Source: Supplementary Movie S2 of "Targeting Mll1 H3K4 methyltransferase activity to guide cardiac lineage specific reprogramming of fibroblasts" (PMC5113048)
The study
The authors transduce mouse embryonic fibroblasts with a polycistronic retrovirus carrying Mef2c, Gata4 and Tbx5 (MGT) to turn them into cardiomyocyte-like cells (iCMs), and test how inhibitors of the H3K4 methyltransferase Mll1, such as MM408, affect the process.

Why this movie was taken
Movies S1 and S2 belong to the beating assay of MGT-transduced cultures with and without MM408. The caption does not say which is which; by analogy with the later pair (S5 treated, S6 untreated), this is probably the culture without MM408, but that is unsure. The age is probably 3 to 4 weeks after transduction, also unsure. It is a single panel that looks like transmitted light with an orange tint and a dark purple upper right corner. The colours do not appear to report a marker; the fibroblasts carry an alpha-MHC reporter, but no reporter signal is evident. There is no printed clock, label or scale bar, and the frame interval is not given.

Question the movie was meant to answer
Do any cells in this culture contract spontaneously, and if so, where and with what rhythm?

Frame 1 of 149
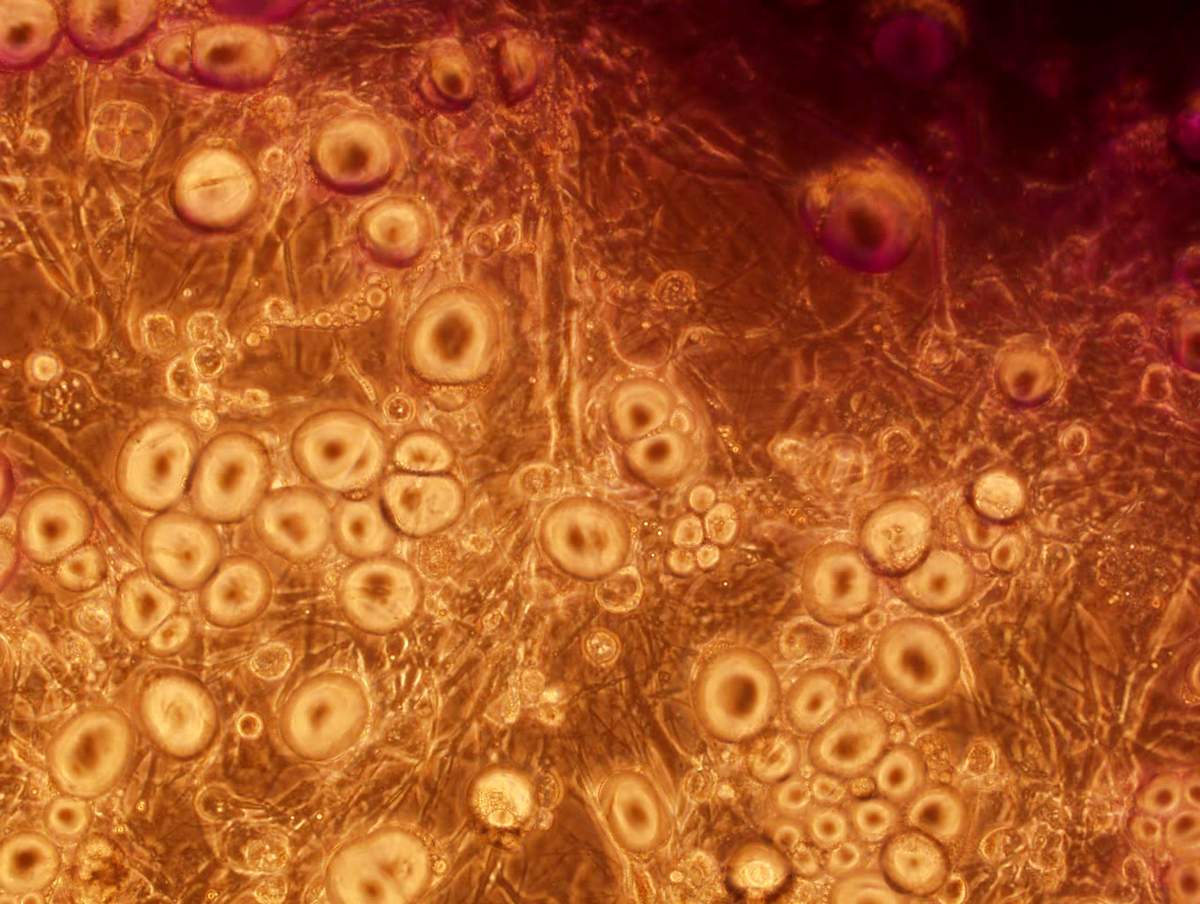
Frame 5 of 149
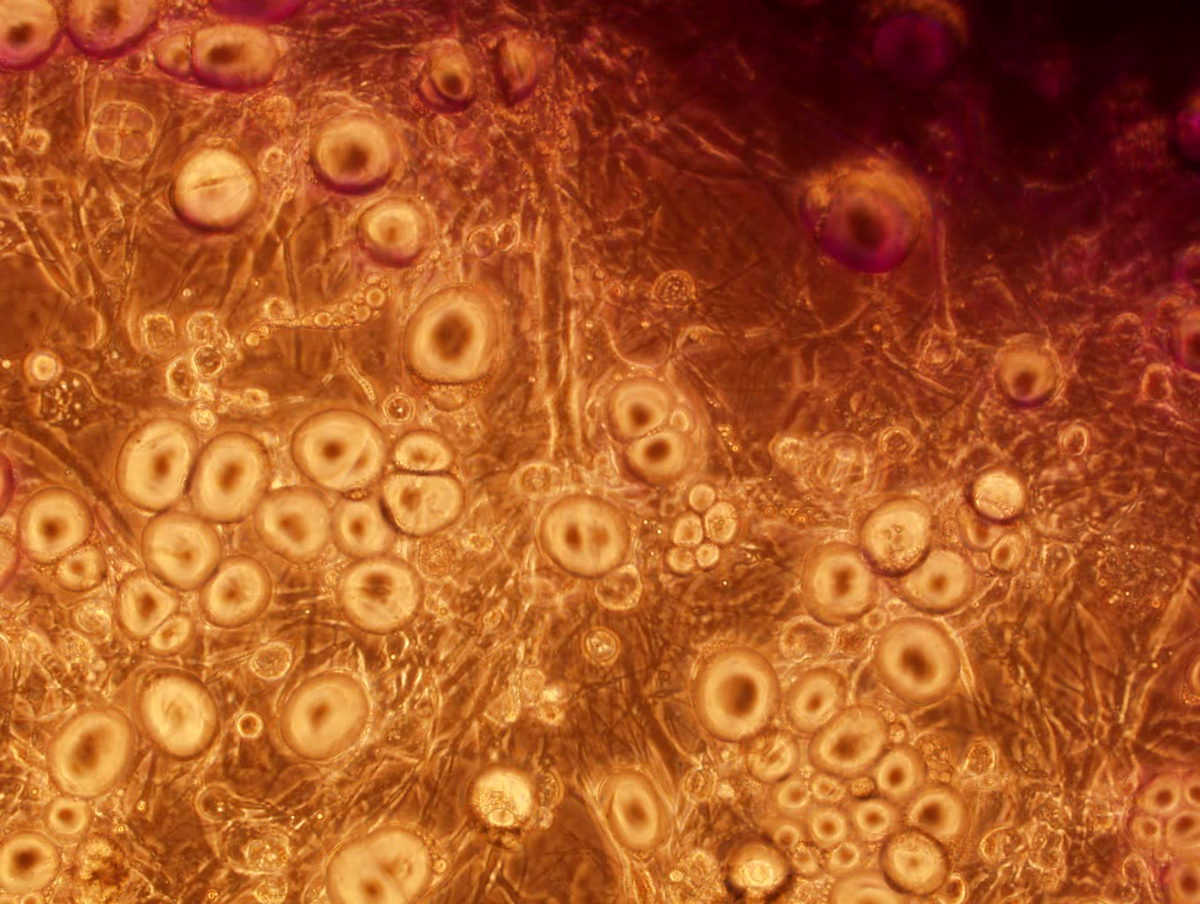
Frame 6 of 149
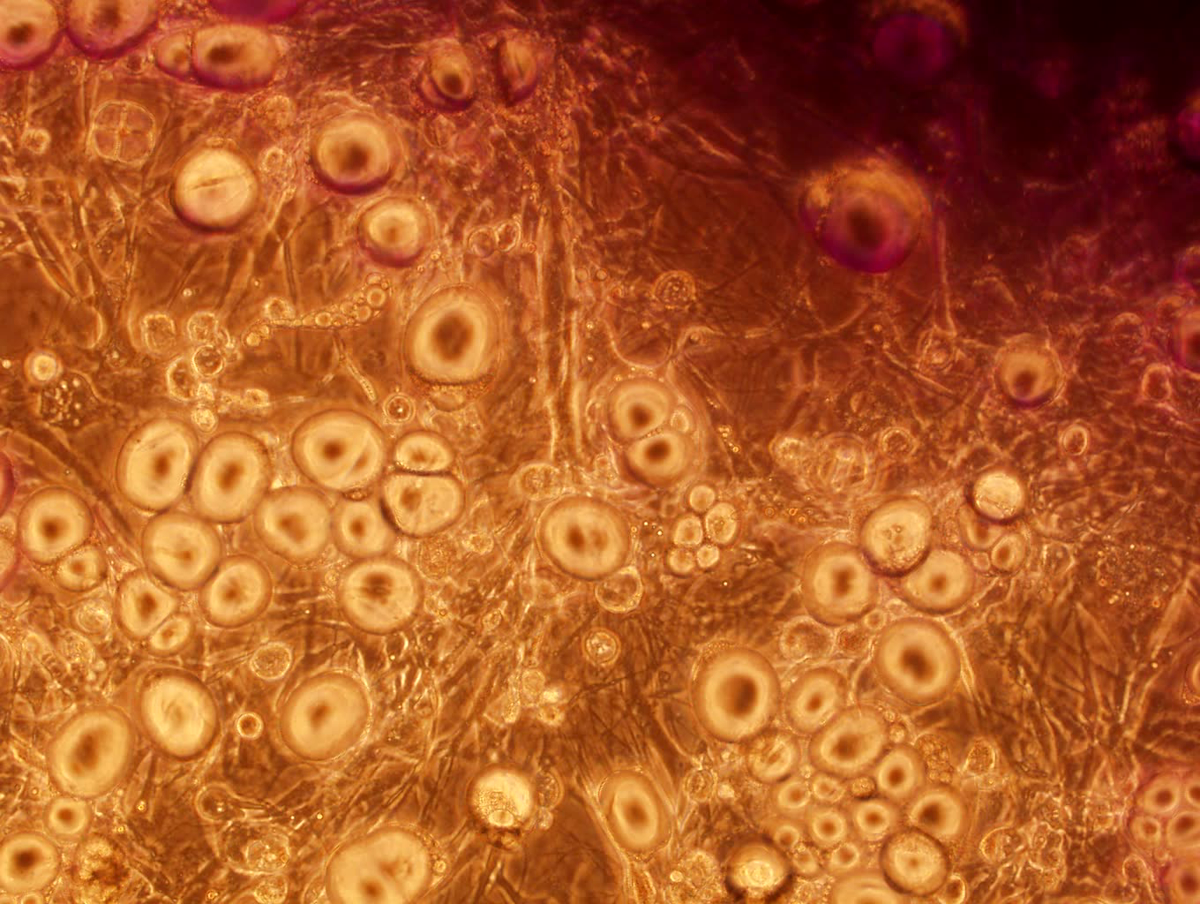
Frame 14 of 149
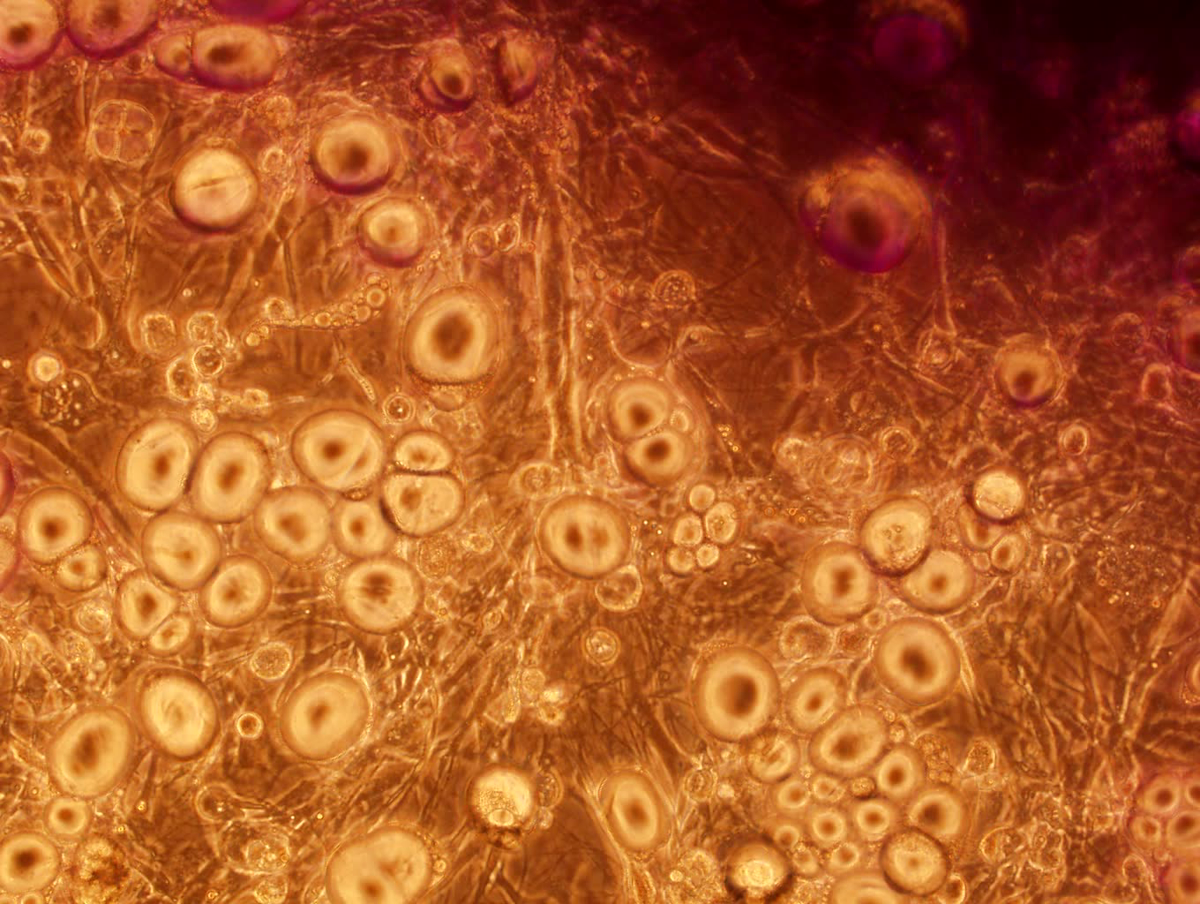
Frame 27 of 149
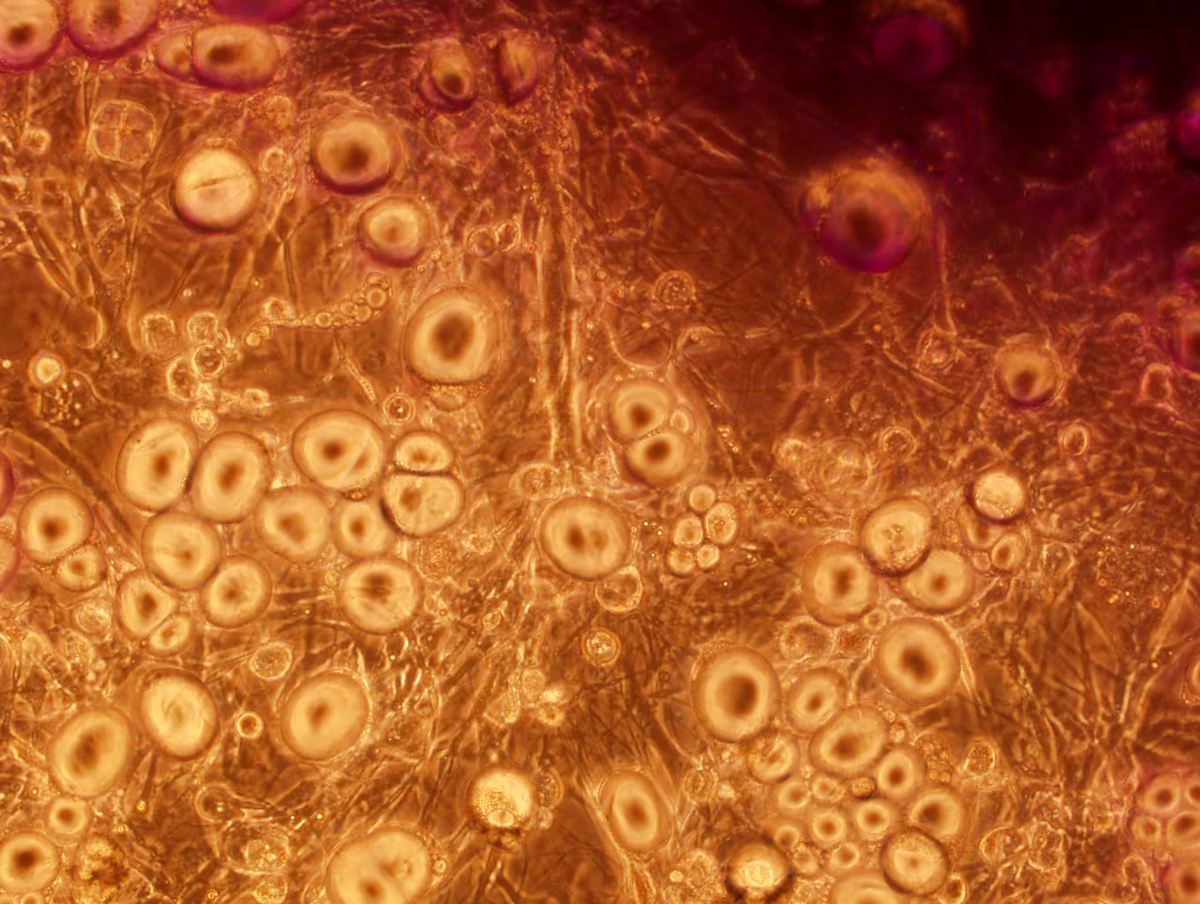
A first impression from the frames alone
Probable adipocyte-like cells fill a culture meant to become cardiac. Seen: many smooth refractile spheres, single, paired and in graded clusters, around and away from the beating site. Established: embryonic fibroblast cultures contain cells that can make fat, and H3K4 methylation marks active lineage genes, including those of competing fates. Inference: a fat programme may compete with the cardiac one, and Mll1 inhibition could act partly by suppressing it. Their lipid nature is unproven, and this single movie cannot show a treatment effect.

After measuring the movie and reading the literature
Fat-like cells crowd a heart-reprogramming culture
The many large bright spheres in this one untreated heart-reprogramming field are very probably fat cells, and the paper already reports such cells, stains them and says that the drug reduces them.

What cannot be tested comes first: none of the movies carries a lipid stain, no untransduced fibroblast culture was filmed, and there is one field per condition. The movies alone therefore cannot prove fat, its cause or a drug effect.

Mouse embryonic fibroblasts given three heart-making factors were filmed to see whether any beat. The field is crowded by something else: large, smooth, glassy spheres. They are real. Hand annotation gives 59 in this one field, covering 19.5% of it. They are embedded in the cell layer and stay still while a small bundle among them twitches.

Their lens-like brightness, sharp outline and clustering in graded sizes look like fat cells holding one or a few big droplets. In the calcium-dye movies of sister cultures some round cells have a dark interior and a bright rim, some with a crescent at one side. I picked 18 of these by eye; all had a core dimmer than the rim, one barely. When round objects were instead found automatically, only 3 of 60 and 5 of 60 were clearly dark-cored, most hits being small bright spots. This evidence is illustrative only, and a watery vacuole could look similar.

The supplement identifies this movie as untreated and Movie S1 as its MM408-treated partner, both at 4 weeks. S1 has 15 such spheres, 4.0% of the field. The direction fits a drug effect, but choice of field could explain it. No comparable crowd appears in the cardiac-fibroblast movies S5 and S6, which differ in cells and optics.

The source paper answers the identity question as far as it can be answered. It states that the three factors induce adipocyte-like cells, and that blocking Mll1 reduces them. Figure 4d shows lipid-stained round cells and clusters in the untreated culture and few with MM408, at day 14. Ebf1, Fabp4 and Pparg are lower with MM408 at day 11, though Ebf1 is not lower at days 3 and 5. Knocking down Ebf1 or Mll1 raises the yield of reporter-positive cells, and the closing model draws fat as the rival fate. The first reader's inference is the paper's own conclusion. The remaining figures concern the screen, inhibitor dose and cardiac markers.

The competition argument remains an inference from expression and knockdown; individual cells were not followed. The nearest other papers opened concern mutant human heart cells turning toward fat and the sister enzymes MLL3 and MLL4 in fat formation. What is left as new is small: such cells appear still present at 4 weeks, and not absent under the inhibitor. The observation is confirmed and the reading supported, but it is already the paper's headline.

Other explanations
1. Watery vacuoles or swollen cells: smooth, dye-poor, so the fluorescence does not exclude them. Against: strong lens-like refractility and Oil Red O-positive lookalikes in the same system. Needs a lipid stain on the filmed cells, which cannot be run. About 5%.
2. Floating dead cells, bubbles or oil: against, spheres are embedded in the mat with flattened borders and the field does not drift over 149 frames. About 2%.
3. Adipogenesis independent of MGT: no untransduced movie, so not testable in the pixels. Against: Ebf1 and Fabp4 in MGT+DMSO exceed MEF, and the authors state that MGT increases adipocyte formation. The Oil Red O panel shows no MEF control. About 15% as the main cause; this concerns cause, not identity.
4. S2/S1 difference is choice of field: one field each, unblinded, so the movies cannot exclude it. S3 (treated) and S4 (untreated) gave 7 and 11 hand-picked rings, too few and too selected to decide. The paper's Oil Red O is one field each without a plotted count, though its text calls the decrease significant.

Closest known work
Nearest: PMC5113048 (source; opened): same cells, factors and inhibitor and the same conclusion, with lipid stain and genes. What is left as new is only that similar cells are seen at 4 weeks rather than day 14, in one field per condition, without a stain. PMC6003642 (opened in part): human PKP2-mutant cardiomyocytes become multilocular brown/beige adipocyte-like cells; different cells and cause, no MGT or Mll1. PMC3869375 (opened in part): MLL3/MLL4 are needed for adipogenesis, including PPAR-gamma-driven adipogenesis in MEFs; different enzymes, no cardiac factors.

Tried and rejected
Automatic counts: the radial detector's small objects and the blob finder's 147 versus 100 were false hits on texture, so hand annotation was used. Unselected round-object test in S3/S4: only 3/60 and 5/60 clearly dark-cored, so the ring argument was weakened to description. One hand-picked S3 object had almost no dark core (core/rim 0.96). Transmitted-light core/rim ratios were inconsistent (11/19 in S2, 2/6 in S1 dark-cored) and not used. Beating of spheres: none found. Beat rate in real units: frame interval not given. S3 versus S4 as a treatment comparison: rejected because hand-picked.

